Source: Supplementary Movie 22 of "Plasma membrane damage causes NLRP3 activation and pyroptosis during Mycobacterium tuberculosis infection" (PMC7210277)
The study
The authors use live imaging of single human macrophages to study how Mycobacterium tuberculosis, and other triggers such as silica crystals, relate to membrane damage, inflammasome assembly and cell death.

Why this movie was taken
It is the silica part of the work; no bacteria are mentioned. THP-1 cells (human monocytic line, differentiated to macrophages) express three tagged proteins: mNeonGreen-ALG-2 (green; calcium-binding, recruited to sites of plasma membrane damage by calcium influx), Gal3-mScarlet (magenta; galectin-3, binds sugars normally hidden inside phagosomes, a marker of ruptured phagosomes) and ASC-mIRFP670 (grey; inflammasome adaptor that gathers into a speck on assembly). No silica label is described. Confocal time-lapse. Two panels show the same field: left, green and magenta; right, grey, taken from the colours to be ASC. The printed clock runs from 0.0 to 37.0 min over 75 frames, about 30 s apart; whether zero is silica addition is not stated. Scale bar 10 µm.

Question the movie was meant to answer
How does the distribution of each of the three reporters change over time in a silica-treated cell, if at all, and where and when?

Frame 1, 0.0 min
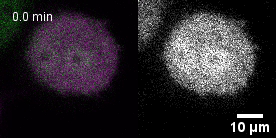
A THP-1 macrophage engulfs particles such as silica into phagosomes, which then fuse with lysosomes. In other work, silica crystals rupture these compartments, and the spilled contents, together with potassium loss from the cell, are thought to activate NLRP3. NLRP3 then nucleates ASC, which polymerises within minutes into one speck that activates caspase-1, leading to gasdermin D pores and pyroptosis. The three reporters separate these steps: galectin-3 should gather on phagosomes whose inner sugars become exposed, ALG-2 should move to membrane where calcium enters, and ASC should collapse from a soluble pool into a speck. Their order would show whether damage comes before assembly, and at which membrane.

At the start, this rounded cell, about 35 µm across, appears to be in the resting arrangement. ASC fills it as a grainy haze with no speck, the graininess being mostly detector noise. Galectin-3 and ALG-2 are also diffuse, with no galectin-3 puncta and no ALG-2 at the cell edge, so this optical plane shows no sign of ruptured phagosomes or plasma membrane damage. A few small dim spots inside could be vesicles or particles that exclude the proteins, but unlabelled silica cannot be identified. The neighbour has relatively more ALG-2 signal, probably reflecting uneven expression.

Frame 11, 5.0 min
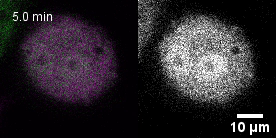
The three reporters stay soluble over these five minutes: ASC forms no speck, galectin-3 makes no puncta and ALG-2 does not gather at the cell edge. Neither phagosome rupture nor inflammasome assembly is therefore detectable in this plane, while the cell keeps its outline apart from small shifts, as expected if its surface is intact.

One compartment about 3 µm across, near the cell margin away from the neighbour, becomes distinct from about 1 min and persists, excluding all three proteins. It is probably a vacuole or a phagosome, perhaps holding silica, that grew or moved into focus. Galectin-3 does not coat its rim, so it shows no sign of exposed luminal sugars.

The other two dim spots each sit inside a zone slightly richer in ASC and ALG-2. I earlier suggested vesicles or particles, but nucleoli within nuclei or nuclear lobes now seem more likely, since resting ASC is often partly nuclear in monocytic cells.

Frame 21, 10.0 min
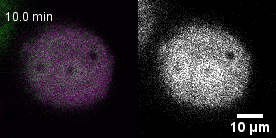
The macrophage is still in its pre-activation state: ASC stays soluble with no speck, galectin-3 gathers on no compartment and ALG-2 does not move to the cell edge. The cell is nevertheless moving: its body, the compartment and both nuclear zones travel together by nearly 3 µm, away from the margin that holds the compartment, probably by cortical reshaping or rolling of a loosely attached cell. Its cross-section grows by about 4% up to 8.5 min and then falls back by about 7%, with no loss of soluble reporter, so this is not lasting swelling and the plasma membrane still appears to be a working barrier.

The compartment near the margin persists and still excludes all three proteins, with no galectin-3 coat. If it is a phagosome, its membrane has probably stayed closed to galectin-3, although damage outside this plane, or too small to admit the protein, would be missed.

The two inner dim spots keep their places within the ASC-richer zones, where galectin-3 is relatively weaker than in the surrounding cytoplasm. This fits two nuclear lobes or nuclei with nucleoli better than moving vesicles, though there is no DNA label to confirm it. Whatever silica is doing inside this cell, it has not yet crossed a threshold these reporters can detect.

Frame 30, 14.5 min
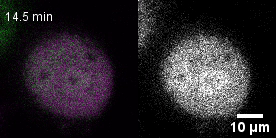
The macrophage is still unactivated by these reporters: ASC remains soluble without a speck, galectin-3 coats no compartment and ALG-2 does not gather at the surface. The cell body instead moves about 3 µm, carrying the two presumed nucleoli and their ASC-richer zones with it, mostly after 12 min. Since the neighbour barely moves, this is probably cortical actomyosin reshaping or rolling of a loosely attached cell, not stage drift. A very faint haze of reporter appears beyond the leading margin by 14 min, perhaps an out-of-focus protrusion.

The compartment near the margin does not travel with the nuclear zones; it ends up closer to the trailing edge and loses contrast, especially for ASC. It has probably shifted partly out of the optical plane or shrunk. Reporter entry through a broken membrane would also erase the contrast, but galectin-3 should then concentrate on the exposed sugars, and it does not.

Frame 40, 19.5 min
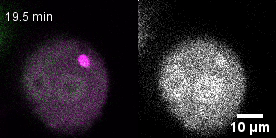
The macrophage's first detectable damage is internal: the compartment near its margin breaks open at about 16.0 min. Its lumen still excludes galectin-3 at 15.5 min, is level with the cytoplasm at 16.0 min, and by 16.5 min galectin-3 fills a body about 4 µm across at that site. Cytosolic galectin-3 has evidently passed through the torn membrane and bound luminal glycans within about a minute, and its persistence to 19.5 min, as the body widens to almost 5 µm, fits stable binding. The compartment was therefore probably a silica phagosome that had stayed near the focal plane.

ASC becomes weakly enriched there in the same step, from 16.5 min, while the soluble pool remains. This is not a speck; ASC may have entered the lumen with galectin-3, though spectral bleed-through is not excluded.

ALG-2 does not gather visibly at the surface, and at the phagosome its signal rises only slightly and holds steady up to 19.5 min. A hole wide enough for galectin-3 has therefore not yet drawn in much of the calcium sensor. The cell also bulges several micrometres away from the ruptured compartment, its cross-section growing by about a tenth after 17.0 min, perhaps through cortical remodelling, while retaining its soluble reporters.

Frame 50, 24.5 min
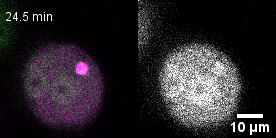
The macrophage now recruits ALG-2 to its ruptured phagosome, about three and a half minutes after galectin-3 filled it. ALG-2 is nearly level with the cytoplasm at 19.5 min, then appears within one 30 s step, at 20.0 min, as a bright spot on the side of the galectin-3 body facing the cell interior. It spreads around the body by 23.0 min and partly subsides by 24.0–24.5 min without vanishing. Galectin-3 stays steady while ALG-2 jumps and extends beyond it, so neither bleed-through nor local galectin-3 depletion explains this.

Calcium has therefore probably risen locally, because ALG-2 binds membrane when calcium does (PMC9436306). Luminal calcium should have escaped when the compartment first tore, so the delay suggests a later source: a wider tear, adjoining lysosomes, or calcium entering through nearby plasma membrane. In other work ALG-2 brings in ESCRT repair proteins, and the fall after 23.0 min could mean partial resealing, but neither calcium nor repair is reported here.

ASC remains soluble, with only its weak patch at the phagosome, and ALG-2 does not gather elsewhere along the surface. The earlier bulge retracts, and the cell's cross-section becomes smaller and rounder as the phagosome moves about 3 µm inward with its margin, probably by cortical contraction. Soluble reporters are retained, so there is no sign of lysis.

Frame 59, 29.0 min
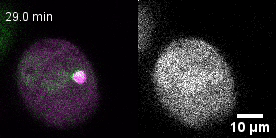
The macrophage sends a second, stronger wave of ALG-2 to its ruptured phagosome. The first wave had ebbed to a low level by 25.0–25.5 min; ALG-2 climbs again from 26.0 min, is bright by 26.5–27.0 min and stays so to 29.0 min, covering the body and its side facing the cell interior. Galectin-3 hardly changes meanwhile, so local calcium has probably risen again, through a reopened or larger leak in the phagosome or in membrane beside it. Recruitment followed by ebb and return would fit repair that fails to hold, although rotation of the body could contribute and repair itself is not visible.

A second, elongated galectin-3 patch appears at the cell margin at 26.5 min, follows that margin inward as a smaller spot to 28.5 min, and is gone at 29.0 min, without obvious ALG-2. It could be another damaged compartment pressed against the surface, or galectin-3 bound at the surface itself. Its loss may mean only that it left the plane, because in the same step all three soluble signals fall by about 10% and the nucleoli fade, while the neighbour does not dim.

ASC forms no speck. The second patch carries no clear extra ASC signal, which makes bleed-through a less likely source of the weak ASC at the phagosome. The cell shifts and elongates, with no sign of lysis.

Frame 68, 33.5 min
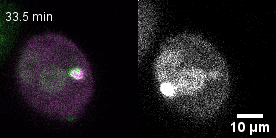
The macrophage assembles its inflammasome: ASC is still soluble at 32.5 min, but one speck is present at 33.0 min and is brighter by 33.5 min. Cytoplasmic ASC falls by about half over that minute, as expected of nucleated, prion-like polymerisation; the speck's apparent 5–6 µm width is probably inflated by saturation and blur. The two inner zones keep more ASC, supporting their identity as nuclei or nuclear lobes, whose pool must leave through nuclear pores. The phagosome also keeps some, perhaps trapped inside.

Damage reaches the cell edge first. A small ALG-2 patch appears at the margin at 30.0–30.5 min and persists to 33.5 min, within about 2 µm of where galectin-3 had gathered at 28.5 min. Galectin-3 first and ALG-2 about four minutes later repeats the order seen at the phagosome, and calcium entering there would suggest a local breach of the plasma membrane. ALG-2 at the phagosome peaks at 30.5–31.0 min and then falls only slightly.

The speck follows galectin-3 entry by about 16.5 min, phagosomal ALG-2 by 13 min and edge ALG-2 by about 2.5 min. It forms near the opposite margin, roughly 19 µm from the phagosome and about as far from the edge patch. Damage therefore probably acts through a signal that spreads, such as potassium loss, rather than by nucleating ASC on torn membrane. Soluble galectin-3 dims slightly up to 30.0 min, together with the other reporters and before any speck, then holds steady, so lysis is not evident.

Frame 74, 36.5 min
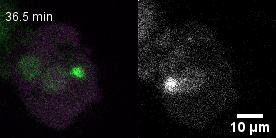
The macrophage is probably entering pyroptosis, about two minutes after the speck formed. Its outline stays smooth until 34.5 min, then small protrusions and angular corners appear from 35.0 min. By 36.5 min its cross-section has grown from about 29 × 35 to 32 × 40 µm, while soluble galectin-3 falls to about half. That loss is larger than the spread of the cell can explain, so protein is probably leaking out; gasdermin D pores would explain this through water entry, cortical failure and then leakage, but no membrane-integrity dye confirms lysis.

The nuclear zones keep losing ASC, consistent with a nuclear pool leaving to feed the speck, but they keep ALG-2, which now stands out against the emptying cytoplasm. The zone nearer the neighbour also begins to shrink from about 11–12 to 10 µm across, perhaps the start of nuclear condensation. The speck stays saturated until 35.5 min, then dims, by leaving focus as the cell deforms or by losing protein.

The phagosome loses almost all its galectin-3 between 35.5 and 36.0 min while ALG-2 there keeps nearly all its brightness. A focal shift would have dimmed both, so galectin-3 or the glycans it holds have probably been released, perhaps through further opening of the phagosome, leaving ALG-2 on calcium-exposed membrane. In the study's other silica movie, galectin-3 also leaves a compartment where ALG-2 remains. ALG-2 does not spread along the cell surface, and its small edge patch has faded.

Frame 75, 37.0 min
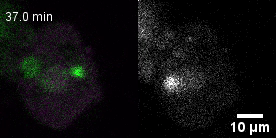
The macrophage probably continues into lysis as the movie ends: soluble galectin-3 falls by about a quarter within 30 s while the cross-section grows by only about a tenth, which favours leakage through gasdermin D pores over dilution by swelling. Loss of focus could contribute, and without a membrane-integrity dye, death is not proven.

The presumed nucleus nearer the neighbour now condenses: the zone that was about 11–12 µm across at 35.5 min is about 9 µm, more compact, and nearly four times richer in ALG-2 than the emptied cytoplasm. It sits exactly where that nuclear zone was, so it is a retained nuclear pool of ALG-2 rather than a new site of surface damage. Nuclei round up and condense as the membrane ruptures in pyroptotic mouse macrophages (PMC6294780), and in the same study's nigericin-treated cell ALG-2 likewise stays in two shrinking nuclei while the cytoplasm empties.

ALG-2 remains bright at the old phagosome, where galectin-3 stays lost. The ASC speck keeps its place but looks dimmer and more diffuse, from defocus or loss of protein; the speck of the nigericin-treated cell fades at the same stage. Overall, galectin-3 entry came first, phagosomal ALG-2 second, a small edge patch of ALG-2 third, ASC assembly fourth, and soluble reporter loss last.

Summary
Macrophages sense silica largely through the damage it does: a torn phagosome disturbs the cell's ions and contents, NLRP3 is thought to respond, and ASC polymerises into a speck that can drive pyroptosis. Here all three reporters stay soluble for about 16 min, while one compartment near the margin excludes them. At about 16.0 min it ruptures, and by 16.5 min galectin-3 fills it and stays bound. ALG-2 arrives beside it abruptly at 20.0 min, ebbs by about 25 min, then returns more strongly from 26.0 min and peaks near 30.5–31 min, probably tracking local calcium. A second galectin-3 patch sits at the cell edge from 26.5 to 28.5 min, and ALG-2 gathers near that place from about 30–30.5 min. ASC condenses near the opposite margin at 33.0 min and its soluble pool drains, more slowly from the presumed nuclei. From 35.0 min the cell deforms and enlarges. Galectin-3 leaves the phagosome between 35.5 and 36.0 min while ALG-2 remains, soluble galectin-3 falls by more than half, and one presumed nucleus condenses. Pyroptotic lysis is the likely explanation, but it is not proven.

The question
Largely answered for this cell and plane: galectin-3 moves to one phagosome (16.5 min), ALG-2 to the same site (20.0 min, with a second wave from 26.0 min), then ASC to a single distant speck (33.0 min). The frames at 10.0, 19.5, 24.5 and 33.5 min show the contrast. ALG-2 at the plasma membrane is less certain: no broad recruitment precedes the speck, only a small edge patch from about 30–30.5 min until about 34 min, which suggests local surface damage. The ALG-2 body at 36.5–37.0 min is the shrinking nuclear zone, not surface damage. One cell, one plane, and no silica label or untreated control mean that neither causation by silica nor damage elsewhere can be judged.

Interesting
1. ALG-2 trails galectin-3 by about three and a half minutes at the phagosome, in two waves, and by about four minutes at the edge. Luminal calcium should leak at once, so calcium may come later, from a wider tear or through plasma membrane beside the compartment; the ebb could be partial repair. I am confident of the phagosome lag, less of the edge pairing and of the cause. The study's other silica movie also shows galectin-3 before ALG-2. Test with volumetric imaging, a calcium sensor, calcium-free medium and ESCRT depletion.

2. The speck forms roughly 19 µm from both damage sites, about 2.5 min after the edge patch, and the presumed nuclei keep ASC longer. A spreading signal such as potassium loss may trigger assembly, with nuclear ASC limited by export. The distance is clear; the mechanism is a guess. Test with high extracellular potassium, an NLRP3 inhibitor, a DNA dye and ASC confined to the cytosol.

3. Galectin-3 disappears from the phagosome within 30 s while ALG-2 stays. Its glycans or contents may be released as the phagosome opens further, leaving calcium-exposed membrane. I am moderately sure this is real, because ALG-2 in the same body hardly dims and the other silica movie shows the same separation, but not of its cause. Test with z-stacks, a lysosomal membrane marker, a membrane-integrity dye and gasdermin D knockout.

